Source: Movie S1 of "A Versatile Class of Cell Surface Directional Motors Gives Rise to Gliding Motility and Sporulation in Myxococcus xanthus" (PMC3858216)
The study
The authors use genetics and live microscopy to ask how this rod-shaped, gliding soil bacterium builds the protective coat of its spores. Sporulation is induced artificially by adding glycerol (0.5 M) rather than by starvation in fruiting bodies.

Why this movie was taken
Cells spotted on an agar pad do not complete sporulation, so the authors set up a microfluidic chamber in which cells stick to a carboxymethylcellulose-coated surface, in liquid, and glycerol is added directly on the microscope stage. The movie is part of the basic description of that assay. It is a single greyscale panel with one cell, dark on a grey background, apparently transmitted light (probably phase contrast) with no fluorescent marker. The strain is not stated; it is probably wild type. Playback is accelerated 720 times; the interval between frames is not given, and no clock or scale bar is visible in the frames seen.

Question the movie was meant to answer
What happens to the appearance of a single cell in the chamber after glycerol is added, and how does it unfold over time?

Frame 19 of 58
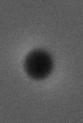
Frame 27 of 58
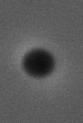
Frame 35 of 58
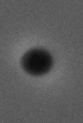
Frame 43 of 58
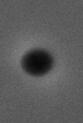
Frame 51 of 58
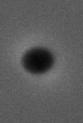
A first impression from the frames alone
Contraction along the old rod axis may run past the sphere, leaving a cell slightly flattened along its former length. In the frames, the extent along the former rod axis keeps falling after the collapse, and by eye it drops about a fifth between frames 15 and 58. The perpendicular extent rises slightly, then holds. The final ovoid is therefore elongated across the old rod axis. A passive envelope losing its wall should stop at a sphere. My inference is that the cell either turned by almost a quarter turn, or kept its orientation while the envelope went on shortening along the old polar axis. The second case would be new: it implies a retained axial memory, such as polar caps that differ from the flanks, circumferential residual wall, or an anisotropic coat. The near-round views around frames 19-25 are what a shape passing through a sphere would give. The oblique ovoids at frames 14, 22 and 23 favour turning, or at least mean that both processes act.

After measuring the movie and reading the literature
Rounding spore's long axis turns, not flattens
In the one filmed bacterium, the rounding spore ends with its slightly longer side across its old length, and its outline got there by swinging through oblique angles rather than by squeezing past a sphere on a fixed axis.

No pole or surface marker exists in this movie, so whether the body turned, or only its shape axis, cannot be tested here. What can be tested is the first reader's idea that contraction ran past a sphere along a remembered axis.

When Myxococcus xanthus loses its wall in glycerol, the rod collapses to an ovoid. In this one cell, extent along the old rod falls 19% between frames 15 and 58, and extent across it rises 5%. The observation is sound. But these are image axes. Along the outline's own axes the longest diameter changes only from 29.8 to 27.7 px and the shortest from 25.7 to 23.0 px. Meanwhile the long axis goes from upright (85 deg, frame 10), rocks (37, 77, 43, 64 deg, frames 14-17), passes 109, 118, 133, 142 and 158 deg, and settles at 169.6 +/- 1.6 deg.

A shape crossing a sphere on a fixed axis should lose its elongation and flip without an oblique stage. Of 450 synthetic cells built that way, with noise up to five times the late level, none kept as much elongation (largest minimum 0.024; real 0.0345) or swung as far obliquely (largest 0.119; real 0.145). I reject the simple overshoot at about 90%.

That the whole cell turned is less certain, about 75%. Rotation describes 14 of 20 frame steps better than a stretch, and 13 of 18 frames compared with the late shape; 6 steps and 5 frames go the other way. Noisy fixed-axis cells can also favour rotation in the step test, and true rotation usually gives a clearer margin, so tilt out of plane or shape change probably adds to it. Loose attachment as cause, and coat or adhesion as the later lock, are untested.

None of the four other movies covers the transition. In the paper's stills, 5 of 7 cells followed to spores show a clear off-axis ovoid, by eye; two end nearly round. The text passes over it. The nearest paper, a review, says spores are rarely perfect spheres and often germinate along an axis unrelated to the ovoid. What is added is one cell's axis track.

Two items stay open. With the axis locked, aspect ratio creeps from about 1.12 to 1.21 while contrast also rises. And motor-driven turning is not excluded, although in Movie S4 clusters move while the outline stays at 32-39 deg. The claimed flattening is best read as turning measured in fixed axes, and of low interest.

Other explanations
1. Fixed-axis contraction past the sphere (original claim), about 5% as the main process. For: old-axis extent falls 19%; 6 of 20 steps fit a stretch better. Against: oblique swing and residual elongation exceed all 450 noise-matched synthetics.
2. Tilting out of plane as a contributor, about 35%. For: aspect ratio dips at frames 16-19 and 25 and later recovers; steps near these frames fit rotation poorly. Against as sole cause: the projected axis still crosses oblique angles. Untested: no z information.
3. Shape axis migrating through a stationary envelope, about 12%. For: no marker excludes it. Against: back-and-forth steps of 34-40 deg (37, 77, 43 deg at frames 14-16) look more like rocking.
4. Halo, shading or threshold, about 3% for the axis switch. Against: same at three contour levels; synthetic halo shifts the oblique component by about 0.008. It may account for part of the late narrowing.
5. Turning driven by Agl-Nfs, about 5%. For: NfsD signal rises after about 2 h (Fig 3A). Against: in Movie S4 (1 cell, 6 frames) the outline axis stays at 32-39 deg while clusters move. The aglQ and nfsD cells in Fig S2A (1 each) re-elongate and are no fair control. Untested.

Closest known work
Nearest: PMC8144978 (review, opened) says M. xanthus spores are rarely perfect spheres and that at germination the elongation axis is random in many spores, independent of their ovoid shape. Same: residual ovoid, and little sign of an inherited axis. Differs: germination, not the ovoid against its parent rod. Left as new: only a one-cell track of that ovoid's axis during formation.
PMC3858216 (source, opened): same movie; stills show off-axis ovoids without comment.
PMC13739271 (eLife, opened): length/width ratios of populations fall and stabilise after 2 h of glycerol; passages read do not address orientation.
PMC12548468 (opened): fruiting-body cells; passages read do not follow a single cell's axis.
PMC3858215 (synopsis, not opened; seen in search).
Seven keyword searches found no report of such a turn or of an overshoot; that is a limited search.

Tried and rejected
Third-harmonic (egg-shape) phase as a body marker: too near noise in most frames. Outline orientation in Movies S2 and S3: bright foci corrupt it, so not used. Dating frames from Fig S2A: no single interval fits early and late panels, so no minutes are claimed. Step-by-step rotation against stretch as a decisive test: rejected, because noisy fixed-axis synthetics can also favour rotation. An earlier count of six figure and movie cells all off axis was withdrawn: it left out the GltD and Fig S2A cells, which end nearly round. Halo or threshold as cause: rejected.

